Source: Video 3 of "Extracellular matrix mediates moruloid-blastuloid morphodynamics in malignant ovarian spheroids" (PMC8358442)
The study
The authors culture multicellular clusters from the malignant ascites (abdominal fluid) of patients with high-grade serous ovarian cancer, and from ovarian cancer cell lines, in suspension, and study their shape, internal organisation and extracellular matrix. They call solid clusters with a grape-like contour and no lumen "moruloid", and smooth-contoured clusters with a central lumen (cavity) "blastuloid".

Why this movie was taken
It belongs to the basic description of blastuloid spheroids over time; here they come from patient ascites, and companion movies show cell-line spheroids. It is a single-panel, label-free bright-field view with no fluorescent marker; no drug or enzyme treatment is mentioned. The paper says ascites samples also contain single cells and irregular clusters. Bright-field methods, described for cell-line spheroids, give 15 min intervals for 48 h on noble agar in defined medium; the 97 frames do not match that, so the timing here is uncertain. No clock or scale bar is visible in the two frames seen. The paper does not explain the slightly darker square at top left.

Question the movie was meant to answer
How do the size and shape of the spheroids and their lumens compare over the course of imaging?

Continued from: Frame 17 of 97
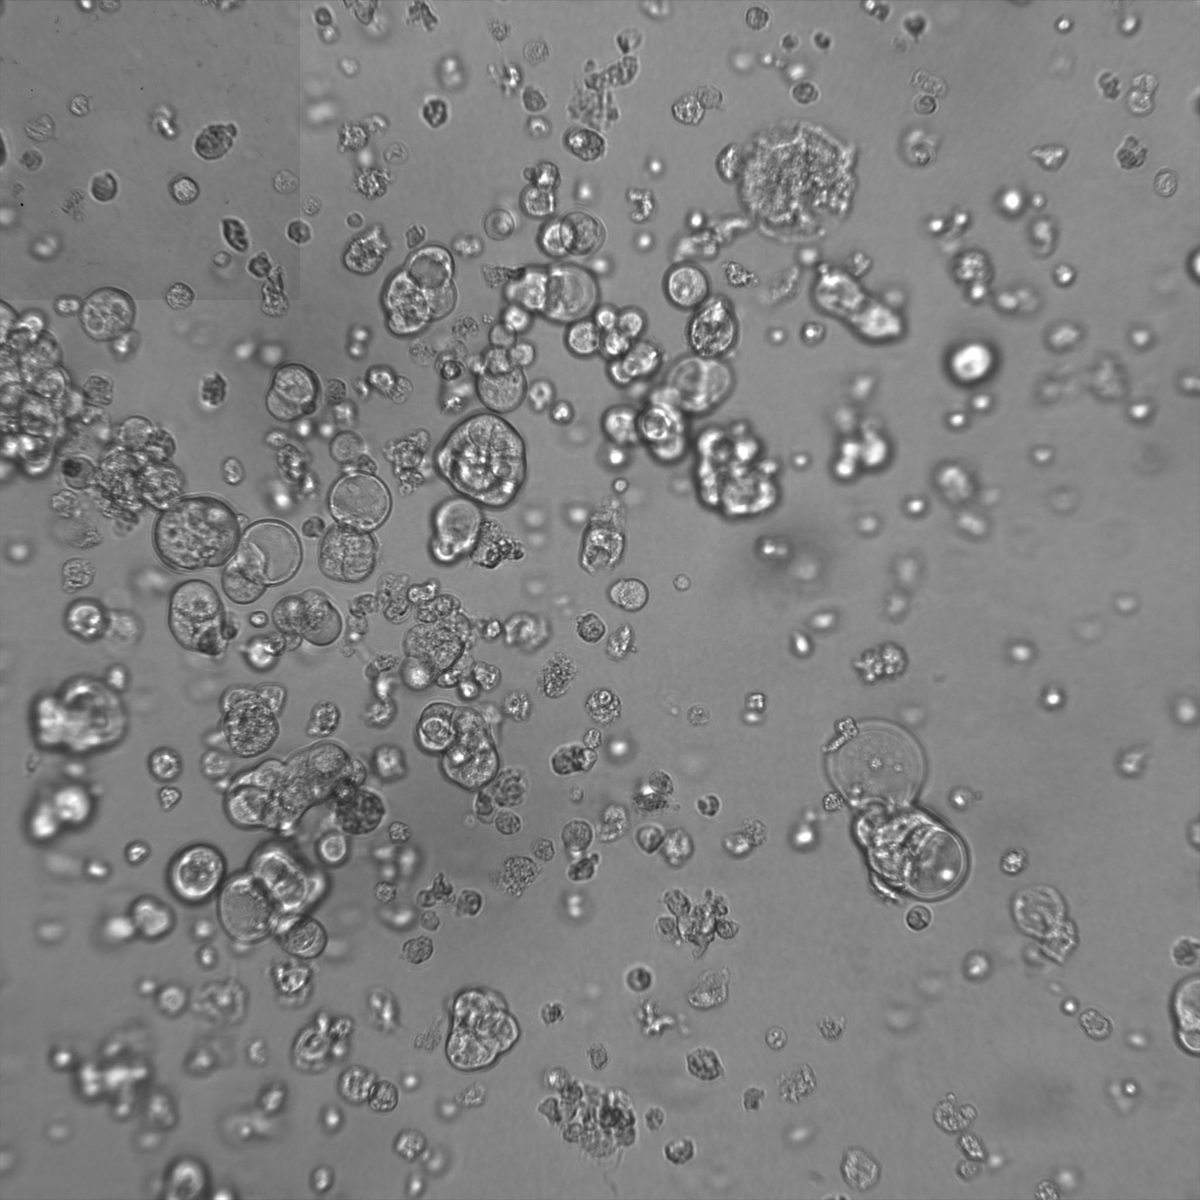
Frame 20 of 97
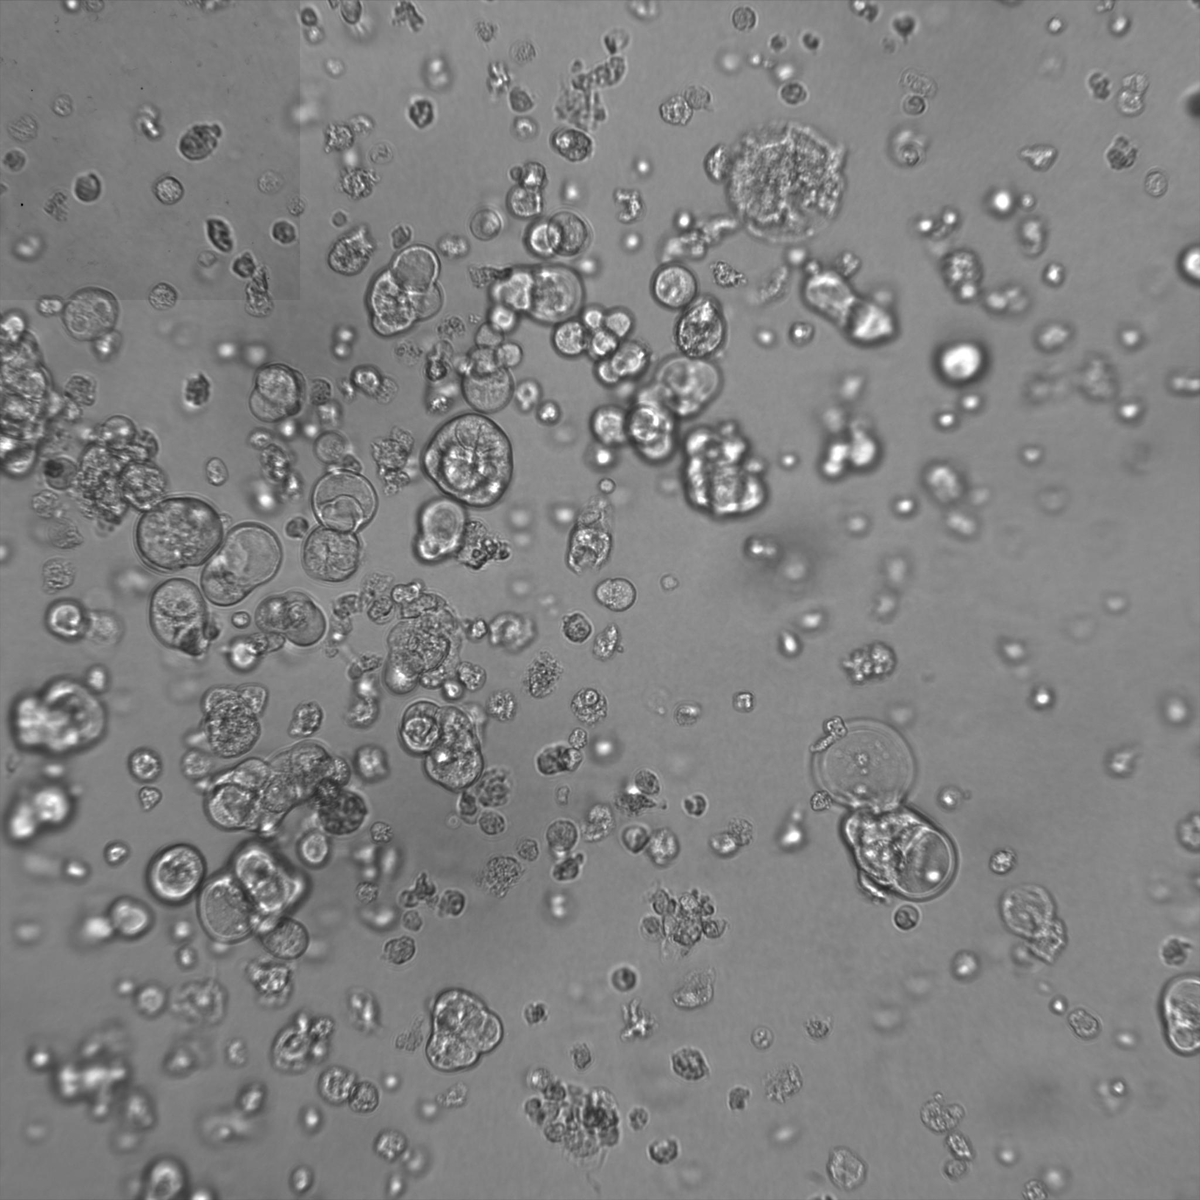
A clear sphere on the crowded side is gaining an inward bulge at its contact with the granular partner, while its outer diameter stays nearly constant. The sphere is almost empty at first; a small dome then appears at the seam and broadens into a larger curved compartment. A cell or membrane bleb may be pushing into the fluid space, driven by pressure or cortical contraction. Bulges appeared here earlier and vanished, so repeated bulging and retraction is likely, though a wall cell moving into view could also explain it. The partner keeps its size and its partitions, so it shows no obvious transfer of volume.

The adjacent clear-and-granular pair takes on a smoother common outline as its cleft becomes shallower, consistent with compaction or turning, while an internal boundary argues against completed fusion. The thick-walled blastuloid candidate still shows inward seams at unchanged size, but the field remains out of focus, so they say nothing about whether its lumen narrowed. The large sparse-side sphere keeps its volume as its contact flattens again.

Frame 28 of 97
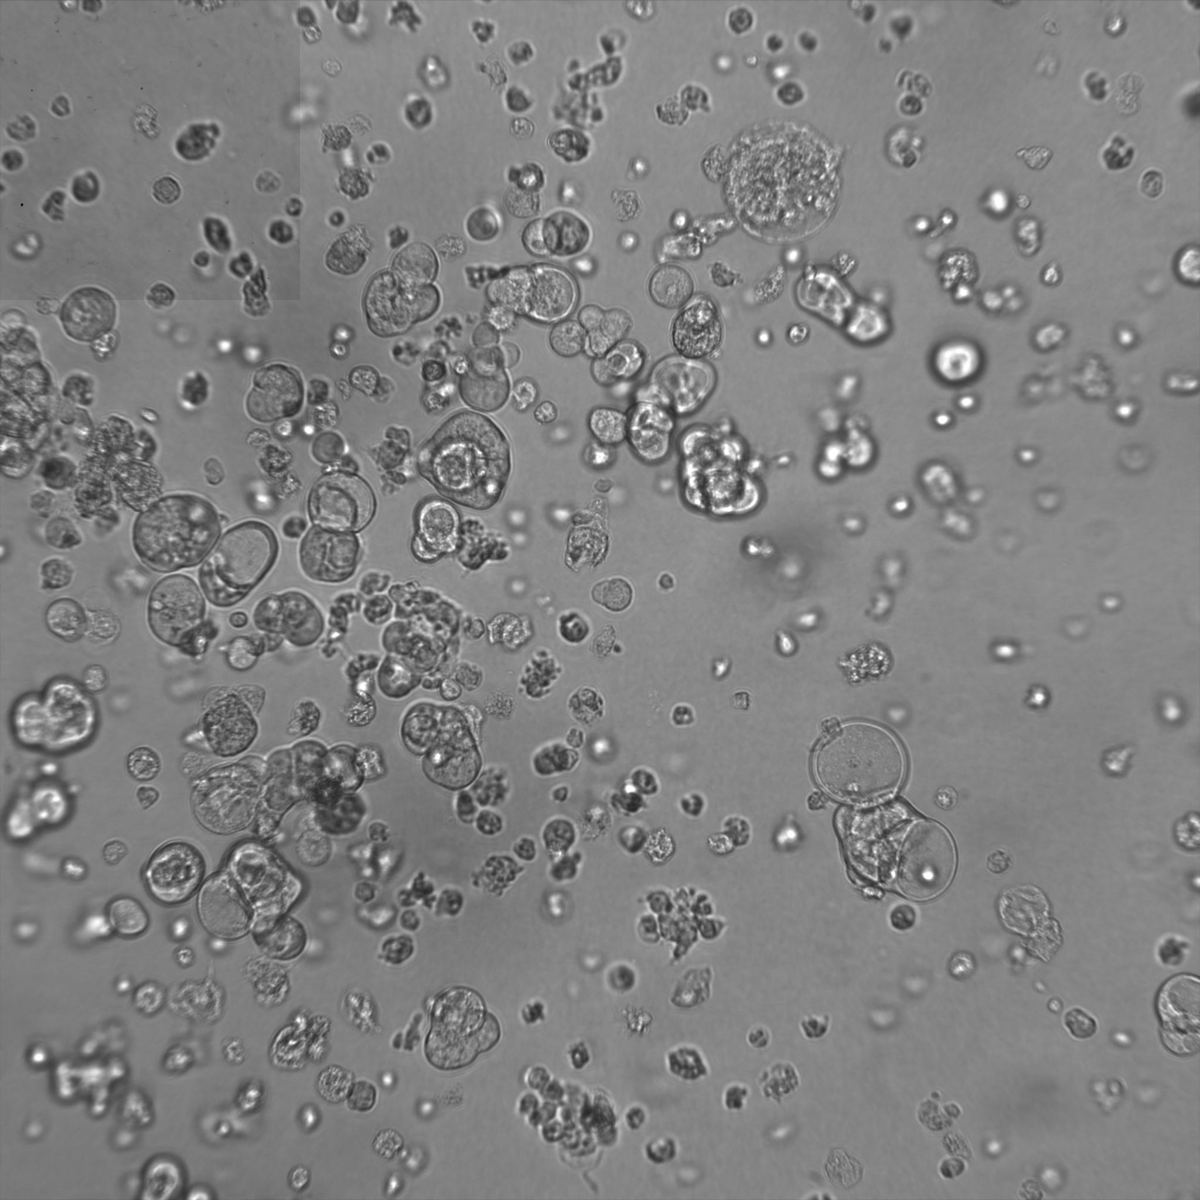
The thick-walled blastuloid candidate again shows a rounded, granular compartment in its interior as soon as the field comes back into focus early in the interval. Its outer size barely changes and its inclusion and side bump have not moved, so the cavity most likely persisted throughout, without turning or closing. Its wall carries radial seams, as tall cells standing around a small cavity would.

The crowded-side clear sphere loses its inward dome, regains a small one, flattens again and ends with a broad curved compartment, with little change in diameter. This recurrence at one contact fits repeated bulging and retraction, perhaps driven by cortical contraction. The pale rounded body in the lower crowded cluster is slowly widening again after its contraction, as expected if fluid is re-entering it.

The adjacent clear-and-granular pair becomes a smooth, elongated body with an eccentric clear oval bordered by a cellular crescent. Cells may be spreading around a fluid compartment, but fusion is unproven. The large sparse-side sphere does not collapse, while its partner's clear compartment is better exposed, without clear evidence of swelling.

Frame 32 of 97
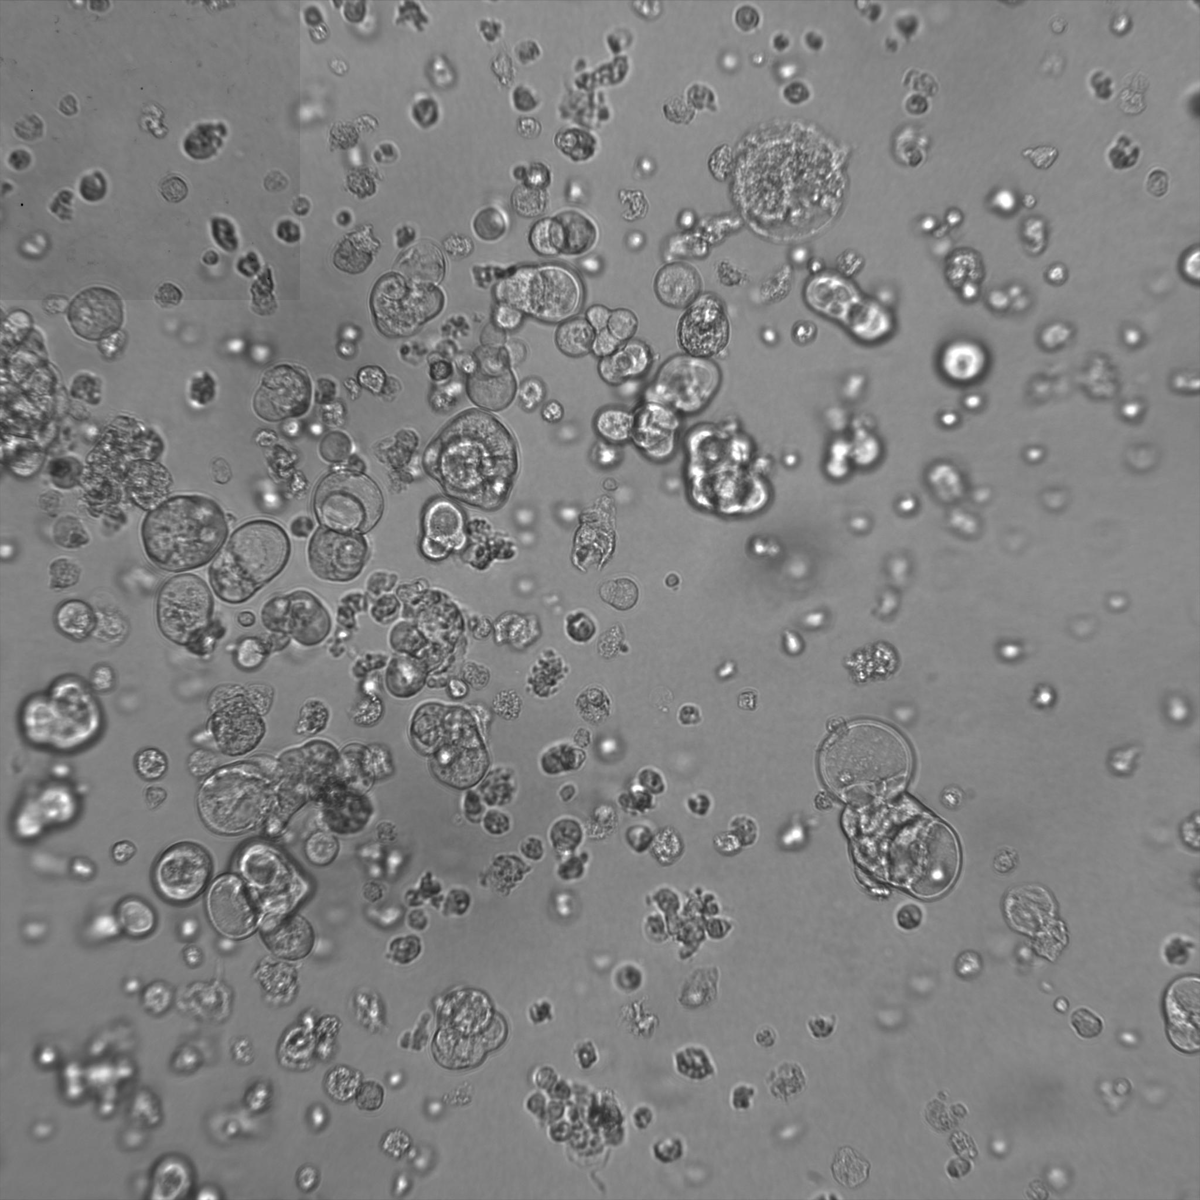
The crowded-side clear sphere goes through another round of its inward bulge: the broad compartment shrinks to a low dome at the seam, then a rounded inclusion regrows over the next frames while the sphere's diameter holds. Its return at the same contact favours a cell or bleb protruding and retracting under cortical tension, though rocking is still possible. The partner's partitions give way to a small rounded compartment without obvious swelling.

In the neighbouring elongated body, the cellular crescent beside the clear oval becomes a granular cap at the lower end, with little change in overall size. Cells may be gathering at one pole, or the body may be turning; neither requires a change in fluid volume.

The thick-walled blastuloid candidate keeps its wall and central granular compartment, further weakening lumen closure. The sparse-side sphere also holds its diameter, but its contact and its partner's clear compartment look more granular. A slight focus shift in the last frame could contribute, so I would not infer leakage or filling.

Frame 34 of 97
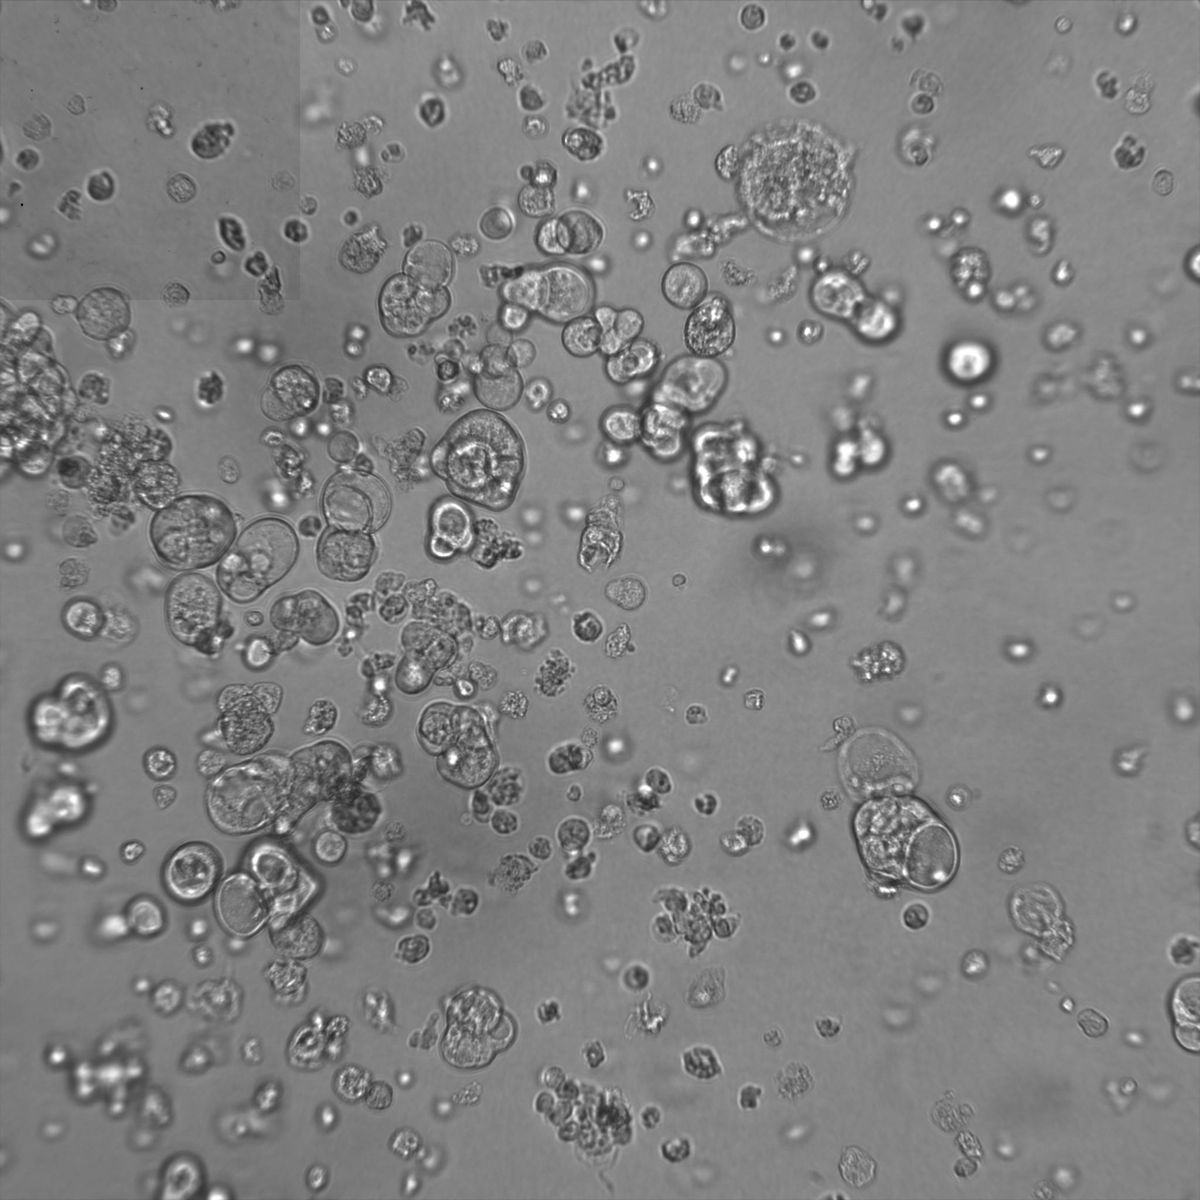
The large clear sphere on the sparse side is probably losing fluid, the first convincing volume change in this pair. Its diameter falls stepwise by roughly a sixth over these two frames and its rim grows fainter, while it stays attached to its granular partner. At the same time the partner pulls into a shorter, smoother oval, and its own clear compartment becomes smaller and more sharply bounded. Cortical contraction with leakage through the wall or junctions would explain both; since the partner does not swell, transfer into it is less likely. Tilt or focus could dim the rim but would hardly narrow a sphere this much, so my earlier caution about leakage now looks too strong.

On the crowded side, the inclusion broadens again inside its clear sphere at almost unchanged diameter, continuing the bulging cycle. In the elongated neighbour, one and then two rounded inclusions appear beside the granular cap, perhaps blebs or cells entering the fluid space, or turned into view. The thick-walled blastuloid candidate keeps its size and core.

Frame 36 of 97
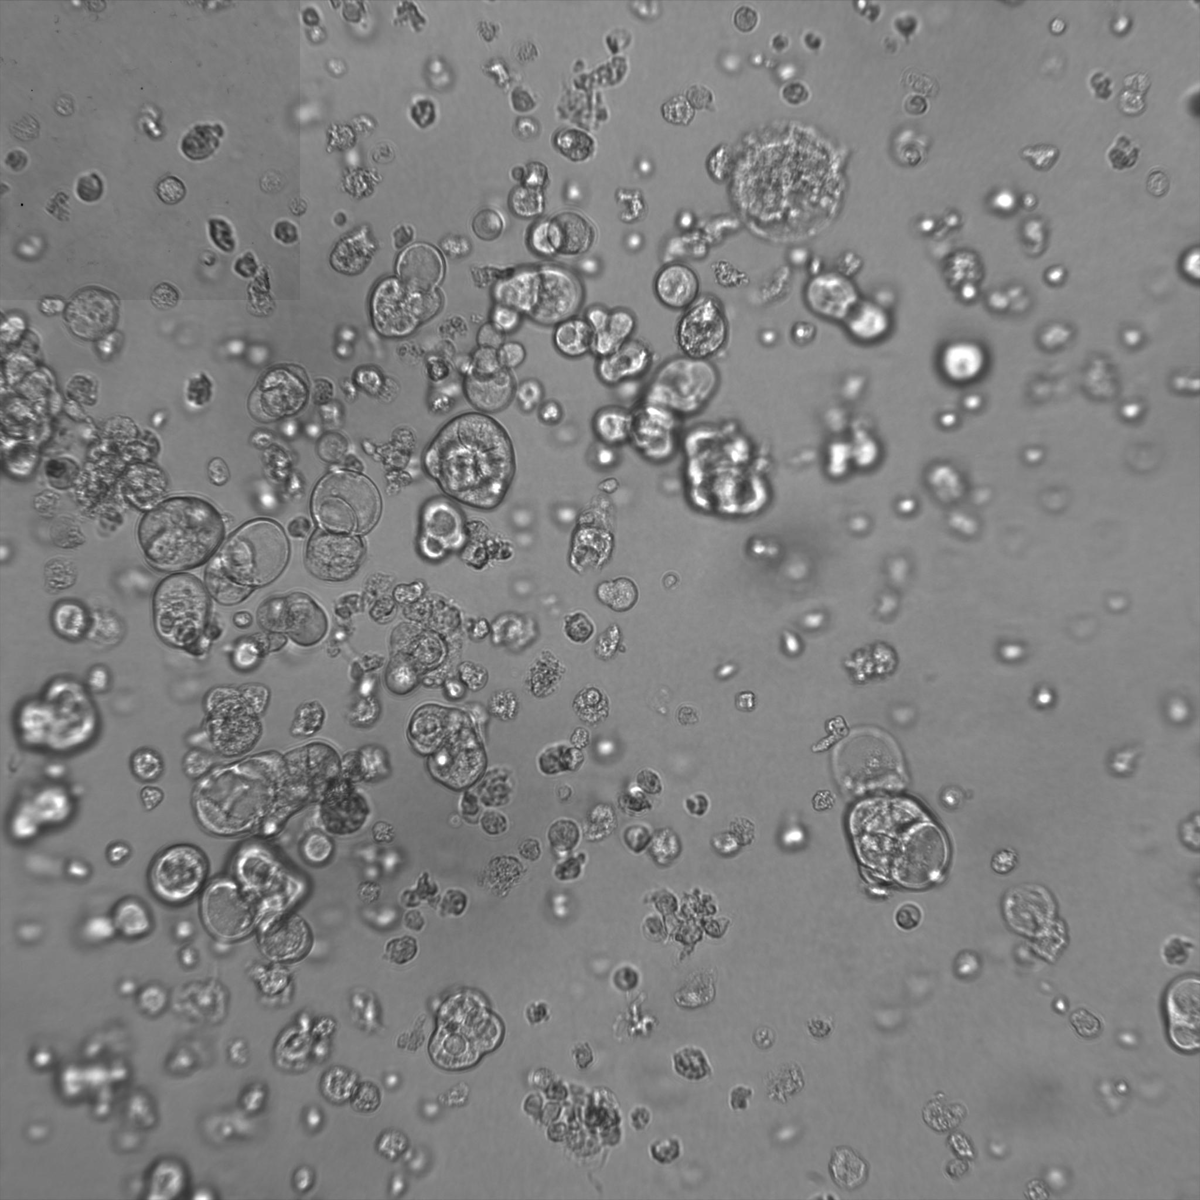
The large sparse-side sphere is still shrinking, which supports fluid loss. Its width falls by roughly another tenth, and it now sits as a low dome over its granular partner, its sides merging into the contact. Its envelope is probably leaking while adhesion holds the base in place, although sinking behind the partner could add to the narrowing. The partner barely changes in size, and its clear compartment does not expand, again arguing against transfer into it.

In the crowded-side elongated body, the rounded inclusions disappear and a clear oval is again bordered by a granular crescent. They were therefore transient: retracting blebs or cells turned out of view fit better than cells permanently entering the fluid. Its neighbouring clear sphere flattens its inclusion, then shows a dome at the same contact, continuing the bulging cycle at steady diameter.

The thick-walled blastuloid candidate keeps its size, but its central ring looks broken into irregular patches and seams. The field has slipped slightly out of focus, and its fixed inclusion and side bump show no rolling, so this is probably not a change in the cavity.

